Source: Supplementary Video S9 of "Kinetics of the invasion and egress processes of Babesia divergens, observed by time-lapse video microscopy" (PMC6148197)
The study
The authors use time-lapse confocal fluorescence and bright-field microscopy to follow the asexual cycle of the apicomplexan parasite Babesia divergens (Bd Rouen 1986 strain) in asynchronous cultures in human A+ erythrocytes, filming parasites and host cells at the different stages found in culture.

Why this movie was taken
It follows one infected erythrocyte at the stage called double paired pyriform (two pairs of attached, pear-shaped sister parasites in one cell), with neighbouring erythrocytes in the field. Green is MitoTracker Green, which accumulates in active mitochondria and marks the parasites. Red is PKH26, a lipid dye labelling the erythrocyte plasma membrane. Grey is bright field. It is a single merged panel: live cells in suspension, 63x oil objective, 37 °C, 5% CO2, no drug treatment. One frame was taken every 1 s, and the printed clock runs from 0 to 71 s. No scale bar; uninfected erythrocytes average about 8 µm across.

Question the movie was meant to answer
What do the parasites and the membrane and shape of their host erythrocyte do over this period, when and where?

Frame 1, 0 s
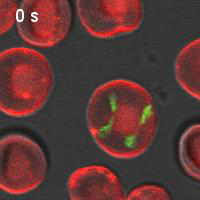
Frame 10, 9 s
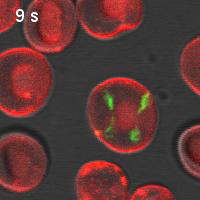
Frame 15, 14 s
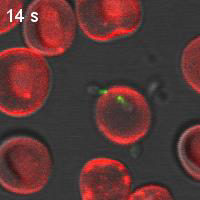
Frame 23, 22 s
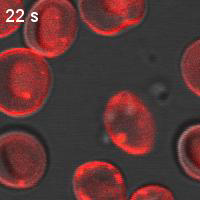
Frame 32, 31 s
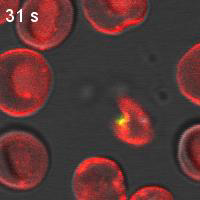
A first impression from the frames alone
The host loses its dimple and snaps into a smaller circle just before or as the parasites leave. Seen: the central PKH26 dimple signal fades between 10 and 12 s with all visible parasites still inside. By 13–14 s the outline is a near-perfect circle about a fifth narrower, with a nearly continuous rim. Established: a disc turning into a sphere of equal area narrows by about this much. Inference: the membrane becomes permeable to water and small solutes first, so egress starts with a chemical or pore-forming step and is not a purely mechanical puncture. Rounding would also remove slack and tension the membrane, which might help a gliding parasite pierce it. Tilt cannot easily explain a persistent circle that coincides with exit.

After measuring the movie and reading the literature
Infected red cells lose their dimple before egress
In five filmed human red blood cells, the membrane signal at the cell's centre faded seconds before Babesia parasites were seen outside, and the cell became a smaller, rounder body around exit; rounding before exit was already described in a later study of the same parasite.

Babesia divergens must open the red cell membrane to leave, so the host's shape just before exit hints at how that membrane fails. The tests that would prove swelling, a volume measurement and dye entry, were not made in these movies.

The first reader's observation is real. In S9 the central membrane-dye signal falls from 93 to 9 between 9 and 12 s while three visible parasites are inside and the rim stays bright. The outline shrinks by about 10% in area, then drops from 72 to 60 px in diameter in one second. Measured neighbours do not change. Two corrections: the cell is not clearly more circular than before and soon becomes oval, and the snap shares its one-second interval with the first exit, so their order is unresolved in S9.

Across movies, central signal falls before the first parasite seen outside in 5 of 5 testable hosts, and narrowing occurs in 5 of 5. Full rounding before visible exit is seen in only 2 of 5: S11, by about 3 s, and S13, by 1 s. S12 is partly rounded one frame earlier. S7 speaks against: it narrows during and after the first crossing. S2 begins already round. One optical slice could miss an early exit.

The best explanation is a leaky membrane that lets the disc round up. The cause is untested here. Bright-field density gives mixed help: edge contrast is high at rounding in S9, S11 and S12, but not in S13 and only weakly in S7. S9 also narrows more than an equal-area sphere should. Parasites press on the membrane at about the same time, so chemistry before contact is not shown. The idea that tension helps piercing has no test.

The source paper reports narrowing and falling density, mainly during and after release, and explains exit by invagination and tension. Figure 4d shows the faded centre at 11 s without comment. The S11 legend calls contraction and release simultaneous, which the frames contradict; S13's legend does not.

The main idea is already in print for this species. A later study times rounding before escape, attributes it to permeabilisation, and shows hosts narrowing, rounding and admitting phalloidin when actin is blocked and parasites stay inside. That supports the inference that egress is not purely mechanical, and makes the finding known. It also reports local deformation first in 76% of events, against a strict chemistry-first order. What is left is small: in drug-free egress, the fading centre is an early visible sign.

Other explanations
1) Parasite contact pulls in the membrane and uses up the dimple; narrowing follows (15%). For: indentation coincides with centre loss (Fig. 4d at 11 s; S11; S12 and S13). Against: S11 and S13 become smooth circles as the dent disappears; published rounding occurs with actin blocked and no local deformation.
2) Exit or a hole comes first and rounding follows (5% as the general rule). For: S7 narrows during and after the first crossing; S9 snaps in the same second as exit. Against: S11, S13 order. A small hole made by an unseen parasite cannot be excluded and would itself be permeabilisation.
3) Tilt or focus (5% as whole cause). For: one slice; S9 rim blurs at 13-19 s. Against: same change in five hosts, neighbours steady where measured (S9, S11).
4) Bleaching: rejected in S9, rim steady while centre fades.

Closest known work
PMC12872469 (Nat Microbiol 2026; opened) and preprint PMC10002801 (2023; opened): same species; RBC deforms, 'rounds up' (2.6 ± 3 s, n = 17), probably by permeabilisation, escape 1 ± 2.4 s later (n = 28); with cytochalasin D it narrows, rounds and admits phalloidin. Same: order, timing, narrowing, explanation. Differs: egress induced by 8-Br-cGMP; I found no mention of dimple fading (word search, not full read). PMC5824807 (opened): P. berghei gametocyte hosts swell first; different stage, with vacuole. PMC11731718 (abstract only): P. falciparum vacuole rounding. Left as new: only that the central signal falls before narrowing in drug-free egress (5 of 5 hosts).

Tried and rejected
Whole-field mask merged the left neighbour in S9 (area discarded). Threshold/watershed split failed for S12 and some S13 frames; replaced by rim-ellipse fits, whose inlier fractions are poor (0.5-0.8) in early S7, S9 and S13 frames, so those early sizes are rough. Edge-shell contrast script returned empty values. Automatic search for the first exterior parasite in S9 was contaminated by the host edge; exit times are by eye. My earlier draft said bright-field density is held at rounding as a pattern; a check did not support that in S13 and only weakly in S7, so it is withdrawn as a general claim.

